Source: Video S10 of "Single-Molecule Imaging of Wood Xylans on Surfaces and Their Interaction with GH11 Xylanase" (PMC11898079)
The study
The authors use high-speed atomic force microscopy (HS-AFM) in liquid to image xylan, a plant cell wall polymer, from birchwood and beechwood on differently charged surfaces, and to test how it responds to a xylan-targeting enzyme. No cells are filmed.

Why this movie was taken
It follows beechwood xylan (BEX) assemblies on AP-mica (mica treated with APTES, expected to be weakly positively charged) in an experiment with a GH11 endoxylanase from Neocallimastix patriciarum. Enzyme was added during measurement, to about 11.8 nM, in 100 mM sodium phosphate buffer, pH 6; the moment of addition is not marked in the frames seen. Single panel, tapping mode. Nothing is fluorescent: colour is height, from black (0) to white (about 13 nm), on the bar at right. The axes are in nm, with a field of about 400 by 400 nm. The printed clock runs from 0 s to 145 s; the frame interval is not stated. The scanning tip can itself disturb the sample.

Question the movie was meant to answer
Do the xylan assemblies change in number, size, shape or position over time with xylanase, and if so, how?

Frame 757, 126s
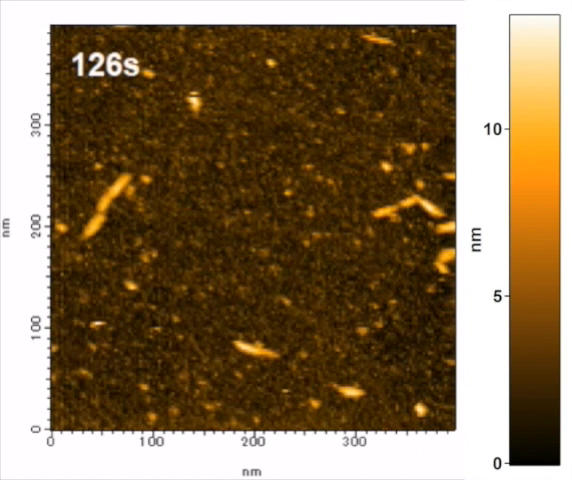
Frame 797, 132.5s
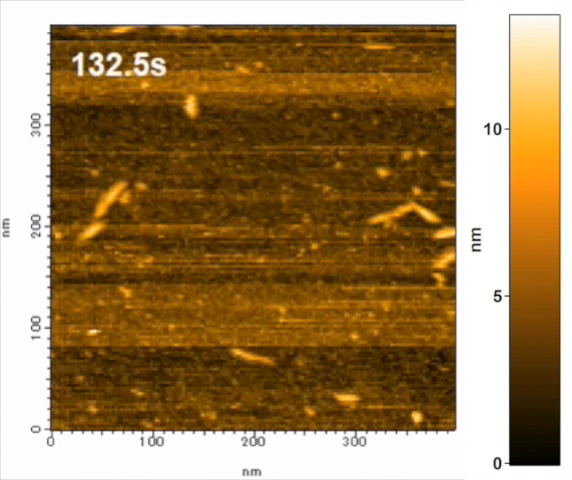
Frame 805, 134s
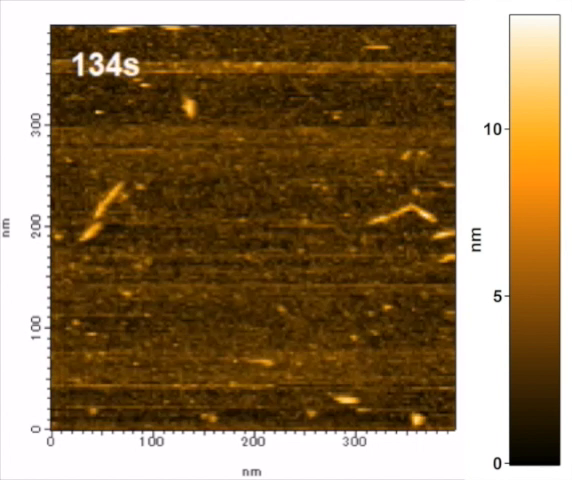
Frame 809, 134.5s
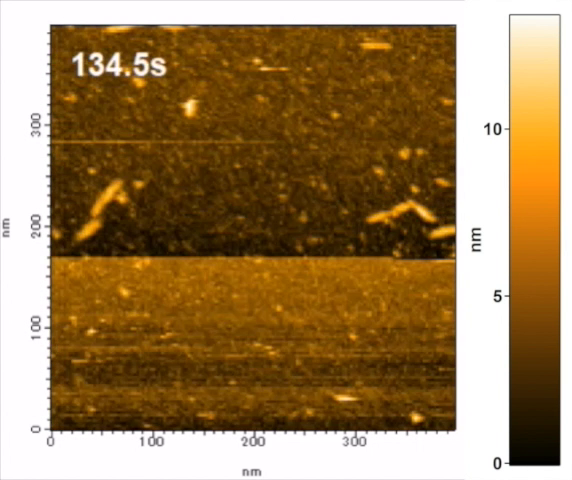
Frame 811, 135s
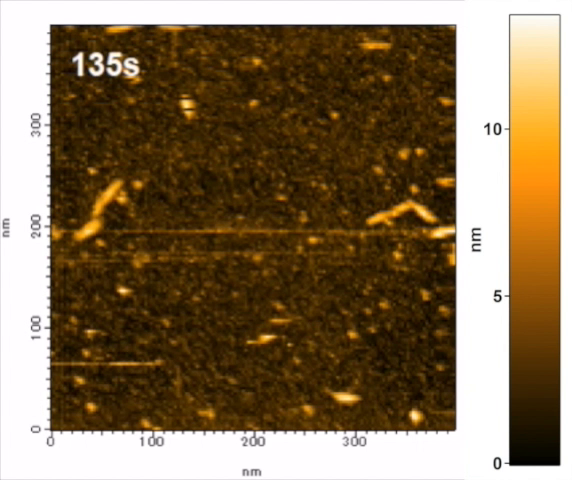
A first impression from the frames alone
The isolated rod may fray or split lengthwise about 5-12 s before it breaks up. Seen: the rod is a smooth single ridge at 116 s. A small spot sits above it at 120 s. At 124-128 s its upper side looks serrated and a thin dark slit seems to run along part of it. At 133 s the upper-left half rises and puts out a spur, and by 134 s that half is gone. Earlier notes said no warning came first. Inference: if the slit is real, the bundle was separating into side-by-side sub-bundles before it detached. This could be enzyme opening packed chains, repeated tip pushing, or a captured fragment lying along the rod. Lengthwise splitting would be a different failure mode from the end-to-end joint openings elsewhere. The detail is close to the resolution limit.

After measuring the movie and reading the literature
Rod did not visibly split; speck beside it
The apparent lengthwise slit in one xylan rod is most likely the gap between the rod and a small speck that sat beside it for about four seconds and left; the rod kept a single ridge in all 265 scans before it broke up, and it broke during the four noisiest scans of the movie.

The decisive test, raw heights in trace and retrace with an inactive-enzyme control, cannot be run on a rendered movie. What follows concerns one rod.

Beechwood xylan forms short rods on AP-mica, and with xylanase present they thin and break. The first reader thought that this rod opened lengthwise 5-12 s before breaking, which would mean side-by-side bundles coming apart.

The rod was followed through the movie's 291 unique scans. Close-ups show a small speck appearing about 10 nm above mid-rod at 124.0 s. It touches the rod, moves off, and is gone by 128.7 s; it is visible in 8 of 9 scans. The dark line lies 6-8.5 nm from the ridge, outside the rod's half-width in 6 of 7 scans where it could be measured. The jagged edge is the contact.

The rod keeps a single ridge in 265 of 265 scans before 132.5 s. The test has limits. It finds ridges 5-7 nm apart, and a narrow groove 40% deep in 24 of 25 late scans, but no groove 20% deep and no broad one of moderate depth. A faint slit is therefore not excluded.

Two effects helped the illusion. Contrast is rescaled under an unchanged colour bar, nearly doubling displayed heights from about 92-95 s. And the spur at 133 s is in one scan, the noisiest of 291; the four noisiest, 799, 803, 809 and 797, fall in the break-up, although 805 and 811, also in it, rank only 15 and 67. Whether a tip disturbance broke the rod, or loose material disturbed the tip, is untested.

There is a weak warning of another kind. The half that goes first narrows from 8.1 to 6.9 nm, and its height relative to a neighbour falls from 1.26 to 1.09, while the neighbour's width hardly changes. Against a special meaning: it began before the speck came, width varies with display gain, and larger swings at 75-96 s led to nothing. Specks were also commoner just before break-up (5 of 9 scans) than earlier (17 of 220), so a link to contact is untested, not refuted.

In the no-enzyme control the detector fired in 2 of 1169 rod-scans, in S9 in 2 of 479, in S7 in 6 of 344; those hits were not viewed singly. S9 shows a similar speck and gap beside a rod that does not split.

The paper reports stepwise break-up, perhaps from enzyme, perhaps from the tip, and thinning of other rods. Tip distortion of soft xylan is known, and so is lengthwise peeling in cellulose. This movie does not show splitting of this xylan rod.

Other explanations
1. Lengthwise splitting into sub-bundles: no raw-height test possible. For: the half that fails first narrows and lowers, which would also follow if one strand had left. Against: double ridge in 0 of 265 scans, no broadening, dark line outside the rod and gone with the speck. About 5%.
2. Gradual thinning of that half before failure (enzyme or tip), compatible with the best explanation. For: width down about 15%, relative height down about 13%, reference rod steady; the paper shows thinning of other rods. Against: 1 rod; starts before the speck; bigger swings at 75-96 s; width falls as display gain rises (rho -0.43). About 50% that real thinning occurred.
3. A docked xylanase opened the chains: no inactive-enzyme movie and no particle identity, so untested. For: timing. Against: docking was at mid-length; S9's speck left its rod unsplit. About 5%.
4. Scan-line artefact only: explains the spur and probably the stepped look at 797-803, not the speck. About 5% for the whole.

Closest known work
Nearest: PMC11898079 (opened), the source paper: stepwise break-up in this movie, thinning of other rods, tip distortion admitted. Left as new here: only that one rod's apparent slit is a passing speck, plus a weak narrowing before failure in that one rod. PMC11170953 (opened, passages): same GH11 enzyme, HS-AFM; soft xylan is easily distorted by the tip, with horizontal streaks; films, not rods. PMC4828794 (opened, passages): CBH I peels microfibrils from cellulose; lengthwise peeling, but different enzyme and polymer, and wider fibres. PMC8045026 and PMC5815216: search results only, not opened.

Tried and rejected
Double-ridge detection on all rods first picked up the printed clock; remasked in a check. Absolute heights rejected because of gain changes. The speck as cause of narrowing was tested by timing only and came out against: narrowing began earlier. The first control used bright synthetic ridges only; grooves in the real scans showed a stricter limit. The earlier draft's count of 244 scans was wrong; the recount is 265.

